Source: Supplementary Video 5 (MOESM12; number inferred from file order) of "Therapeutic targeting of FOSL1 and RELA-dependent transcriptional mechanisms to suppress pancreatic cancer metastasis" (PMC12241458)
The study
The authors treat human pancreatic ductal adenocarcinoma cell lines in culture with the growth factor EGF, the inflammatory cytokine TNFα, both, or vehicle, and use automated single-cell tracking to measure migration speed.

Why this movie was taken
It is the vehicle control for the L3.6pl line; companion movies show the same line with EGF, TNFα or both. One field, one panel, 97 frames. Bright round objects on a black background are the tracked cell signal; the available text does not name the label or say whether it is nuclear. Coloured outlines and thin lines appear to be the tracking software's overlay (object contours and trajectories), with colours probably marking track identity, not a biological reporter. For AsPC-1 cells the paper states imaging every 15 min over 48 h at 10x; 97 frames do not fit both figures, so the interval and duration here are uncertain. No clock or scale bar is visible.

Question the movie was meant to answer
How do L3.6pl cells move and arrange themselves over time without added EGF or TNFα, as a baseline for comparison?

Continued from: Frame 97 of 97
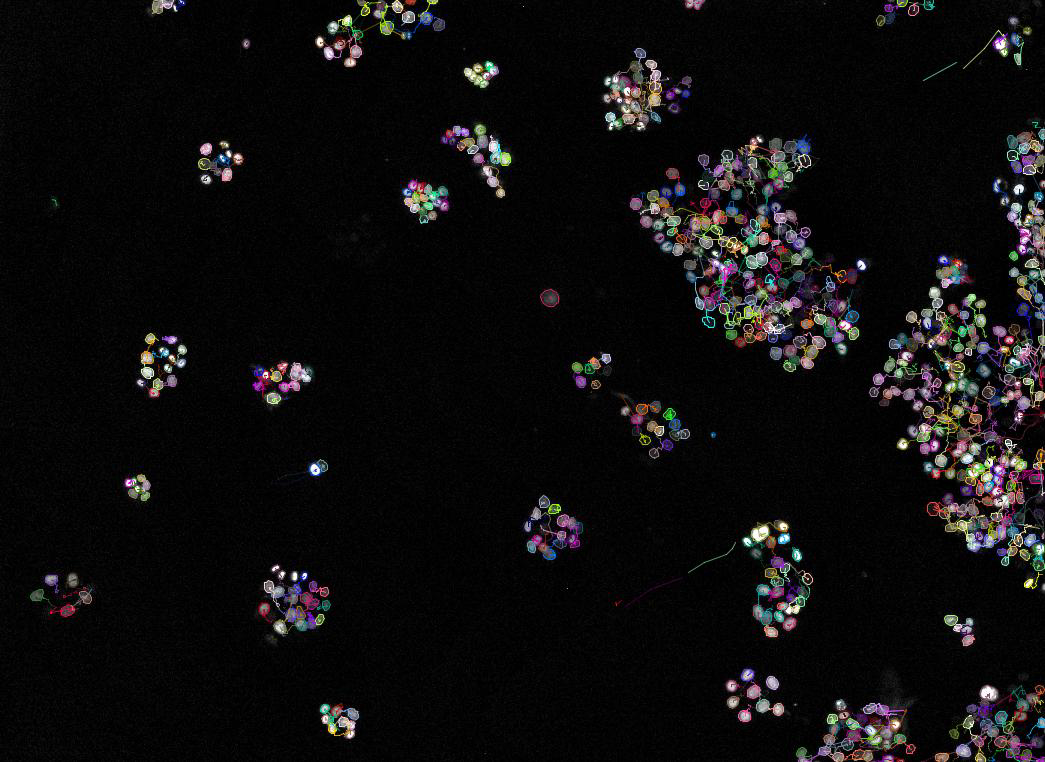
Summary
Without added EGF or TNFα, L3.6pl cells built islands mainly by dividing and staying together. Times are frame numbers, since the interval is uncertain. At frame 1 they were singles, pairs and small groups. By frame 25 many singles had become pairs. Small, bright paired bodies marked probable mitoses and supported a nuclear label, though the label is unnamed. Isolated islands divided roughly every 30 to 35 frames, and sister nuclei often split within a few frames of each other. Daughters usually settled nearby, spreading apart slightly. Detectable nuclei rose about fivefold, from roughly 75 to 80 at the start.

By frame 61 neighbouring islands were joining beside the crowded side, and by frame 73 three groups formed one mass. Probable mitoses continued to frame 97. Cadherin adhesion probably holds daughters close and basal KRAS or serum signalling probably sustains cycling, but neither was visible.

Fast solitary movement was rare and episodic: a bright doublet travelled in frames 1 to 14, a second bright cell moved in frames 37 to 43 and, with a dim companion, in 71 to 75, and two bright bodies moved rapidly from frame 83 to 91, by crawling or drift.

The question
The movie answers this partly. Baseline L3.6pl cells arrange themselves as cohesive, growing islands with little scattering: frames 1, 25, 61 and 97 show isolated groups enlarging around nearly fixed positions, and frames 61 to 83 show neighbours coalescing. Most nuclei shift only locally, while a few move in bursts separated by long pauses.

Absolute speed is not answered, because interval and scale are unknown and some long straight tracks are probably identity swaps. If the 97 frames span 48 hours, about 30 minutes each, the cycle would be about 15 to 17 hours; 15 minutes each would imply about 8 hours, which is unlikely for a human carcinoma line. Protrusions and junctions are invisible, so crawling, pushing by division and passive drift cannot be fully separated. One field cannot show what EGF or TNFα changes.

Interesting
1. Most isolated founders share a similar clock, single cells reaching about eight nuclei in three rounds, and even a very dim colony multiplies. Two cells do not: a large faint nucleus, about 1.4 times the usual diameter, never divides, and a bright lone cell near the field edge sheds bodies in frames 25 to 40 and then fades. The first could be polyploid or arrested, the second probably dies. I am confident of the behaviours, not the causes. DNA content, p21 and cleaved caspase-3 staining would test them.

2. The fast movers look unlike the island cells. They are compact, very bright bodies, each eventually seen with a smaller or dimmer one, and their long displacements run in nearly the same direction although the field itself does not shift. Several long solitary tracks in the EGF and TNFα companion movies have a similar orientation. Medium flow carrying weakly attached or dying cells would explain this; crawling is not excluded. If so, such cells would inflate a measured migration speed. One of them also brightened at least sixfold before its first burst. My confidence is moderate. Phase contrast, actin imaging, a viability dye and a gentle wash would separate crawling from drift.

3. Some islands stay tight with small, bright nuclei while others open into spaced rings. This could reflect different spreading, adhesion or stacking. I am moderately sure of the difference. Confocal imaging with E-cadherin and paxillin staining would test it.

